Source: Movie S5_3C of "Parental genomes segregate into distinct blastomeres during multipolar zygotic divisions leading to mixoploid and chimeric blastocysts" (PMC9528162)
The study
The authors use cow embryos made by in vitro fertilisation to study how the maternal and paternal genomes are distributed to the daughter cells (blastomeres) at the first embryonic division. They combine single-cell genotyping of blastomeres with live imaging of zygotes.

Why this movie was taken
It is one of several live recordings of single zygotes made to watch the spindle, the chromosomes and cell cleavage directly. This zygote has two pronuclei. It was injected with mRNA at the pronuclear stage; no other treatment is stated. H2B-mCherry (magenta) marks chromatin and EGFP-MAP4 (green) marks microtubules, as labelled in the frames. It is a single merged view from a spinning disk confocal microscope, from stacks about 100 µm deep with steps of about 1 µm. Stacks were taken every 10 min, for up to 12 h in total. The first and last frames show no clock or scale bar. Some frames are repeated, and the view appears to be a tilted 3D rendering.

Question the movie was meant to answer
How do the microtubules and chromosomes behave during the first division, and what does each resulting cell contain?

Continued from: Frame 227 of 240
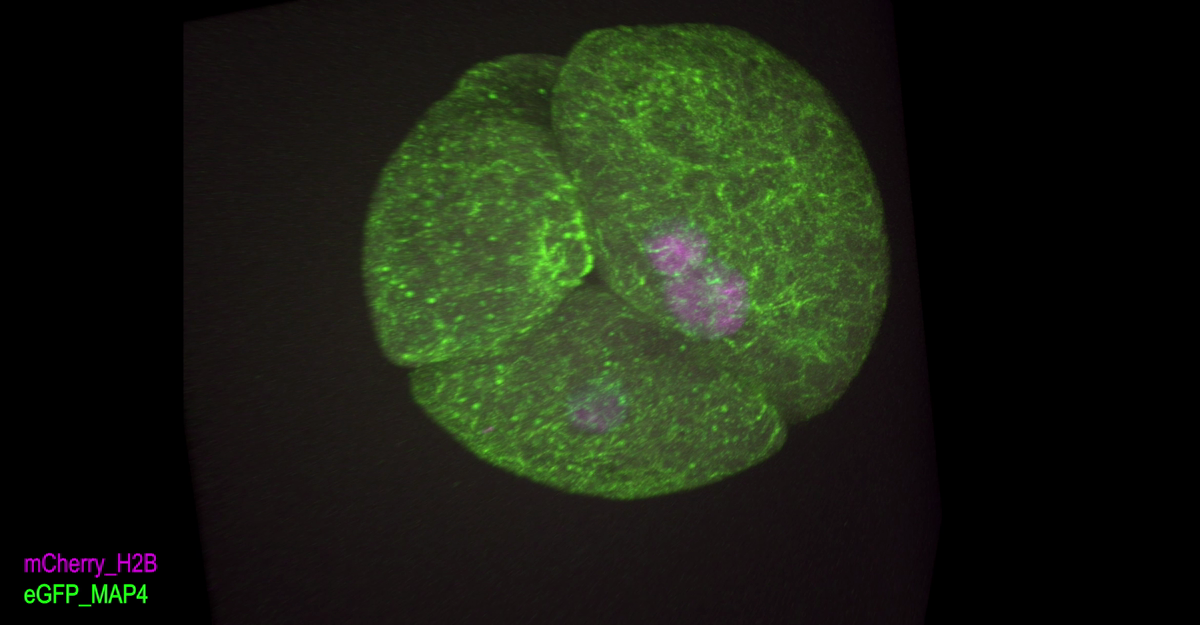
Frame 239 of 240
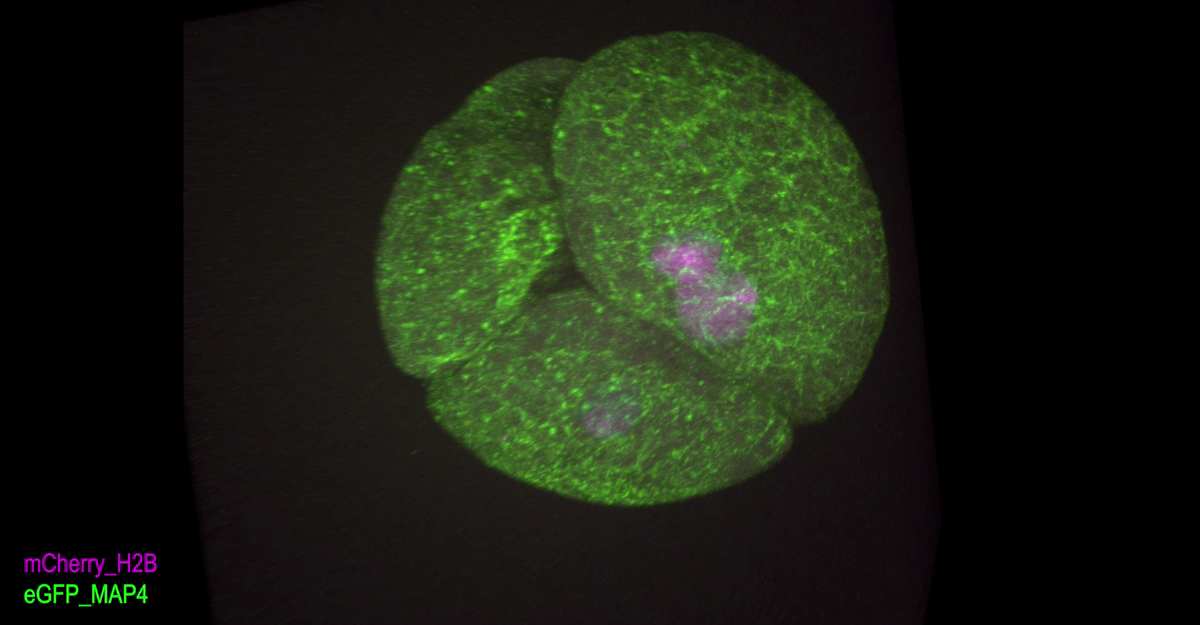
The embryo ends the recording in interphase, and over two 10-min steps its three blastomeres loosen where they meet. In the first step the central lobe's MAP4 loop thins into an open ring, while long, straight fibres appear in the third cell. In the second, the central lobe draws back and a dark gap opens at the three-cell junction, its MAP4 cluster moving with the retreating edge. Cortical tension or rotation could both open such a gap, and the cluster's retreat suggests it is anchored near that lobe's cortex.

The third cell keeps two touching, unevenly marked nuclei, the cortical-nucleus cell keeps one, and the central lobe still shows none, though depth could hide chromatin. One zygote has therefore apparently cleaved directly into a binucleate, a mononucleate and probably an anucleate cell, without visible anaphase. The failure to form one shared spindle probably let whole chromosome sets be parcelled out by furrows, but H2B cannot show which parent each came from.

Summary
Normally, bovine pronuclei meet, each genome builds its own microtubule array, and the arrays fuse into one bipolar spindle whose anaphase sets the plane of a single furrow (PMC8563290). Here the pronuclei stayed about a quarter of a cell diameter apart. Times are estimates, taking each group of about six frames as one 10-min stack.

MAP4 reporter accumulated in both pronuclei for about 50 min, then the envelopes probably broke down between 50 and 70 min (frames 31-45). Microtubules grew around three chromatin groups, two central and one near the cortex, without a visible shared spindle. By about 1 h 50 min to 2 h (frames 67-77) chromatin was decondensing and a one-sided notch had formed, but this furrow stalled while microtubules became interphase-like, probably because Cdk1 activity had fallen. New furrows appeared near 2 h 40 min and outlined about three cells by 3 h (frames 99-107). Until the end, near 6 h 40 min, the blastomeres rounded, shifted and remodelled their microtubules without another spindle. A further lobe looked separate for a while (frames 161-177) and then lost its border with the third cell (frames 183-191). The embryo ended as three cells with two, one and no visible nuclei (frame 239).

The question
The movie answers partly. Microtubules assembled separately around the central and cortical chromatin and also away from chromatin (frames 45-77). I saw neither a shared bipolar spindle nor clear anaphase: the two central groups kept a nearly constant spacing while condensed, and the cortical set never split. In the two-cell control zygote of the same study, one aligned plate separates into two sets that move steadily apart over many frames, so this kind of anaphase is resolvable in such recordings, although a brief or end-on one could still be missed here. The zygote then cleaved into three.

The contents are clearest in frames 227-239: one cell has two touching nuclei, one has a single nucleus, and the third shows none. The single nucleus derives from the cortical set, which stayed in its cell. The larger of the pair probably derives from the outer central group, because a patch of H2B recurs at the third cell's inner edge, though it is almost lost around frame 142. The smaller is probably the inner central group, but that nucleus went out of view from about frame 139 to 185, so this link is inferred. Other bovine work also finds anuclear and multinuclear blastomeres after multipolar first division, and no anuclear ones after bipolar division (PMC10036495). H2B cannot reveal parental origin or chromosome number.

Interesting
1. Two pronuclei gave three chromatin groups. The central pair was already about one pronuclear radius or more apart by the time the envelope was being lost, and it did not separate further until the nuclei swelled. This argues against an ordinary anaphase and for one genome condensing in two clusters, or dividing very early and abnormally. Confidence is low. Imaging every 1-2 min with kinetochores labelled, then sequencing each nucleus, would test this.

2. The first furrow stalled and cleavage resumed from several sites, with star-like arrays nearby. Multiple furrows and failed cytokinesis were also reported in a bovine zygote with distant dual spindles (PMC8563290). Separate organisers may each help place furrows, and the lobe that lost its border suggests that not every furrow was completed, which could help leave one cell binucleate. Confidence is moderate for the sequence and low for the cause. Labelling membranes, centrosomes and active RhoA, then ablating one array, would test it.

3. The apparently nucleus-free cell kept remodelling microtubules and gathered a MAP4 loop at the three-cell junction, which retreated with its edge (frames 227-239). Contacts may anchor microtubules without a nucleus. Confidence is moderate; hidden chromatin must be excluded by DNA staining, and E-cadherin could be disrupted. Small H2B spots already lay near the cortex in frame 1, so aggregates are likelier than lost chromosomes for at least some; DNA staining would distinguish them.

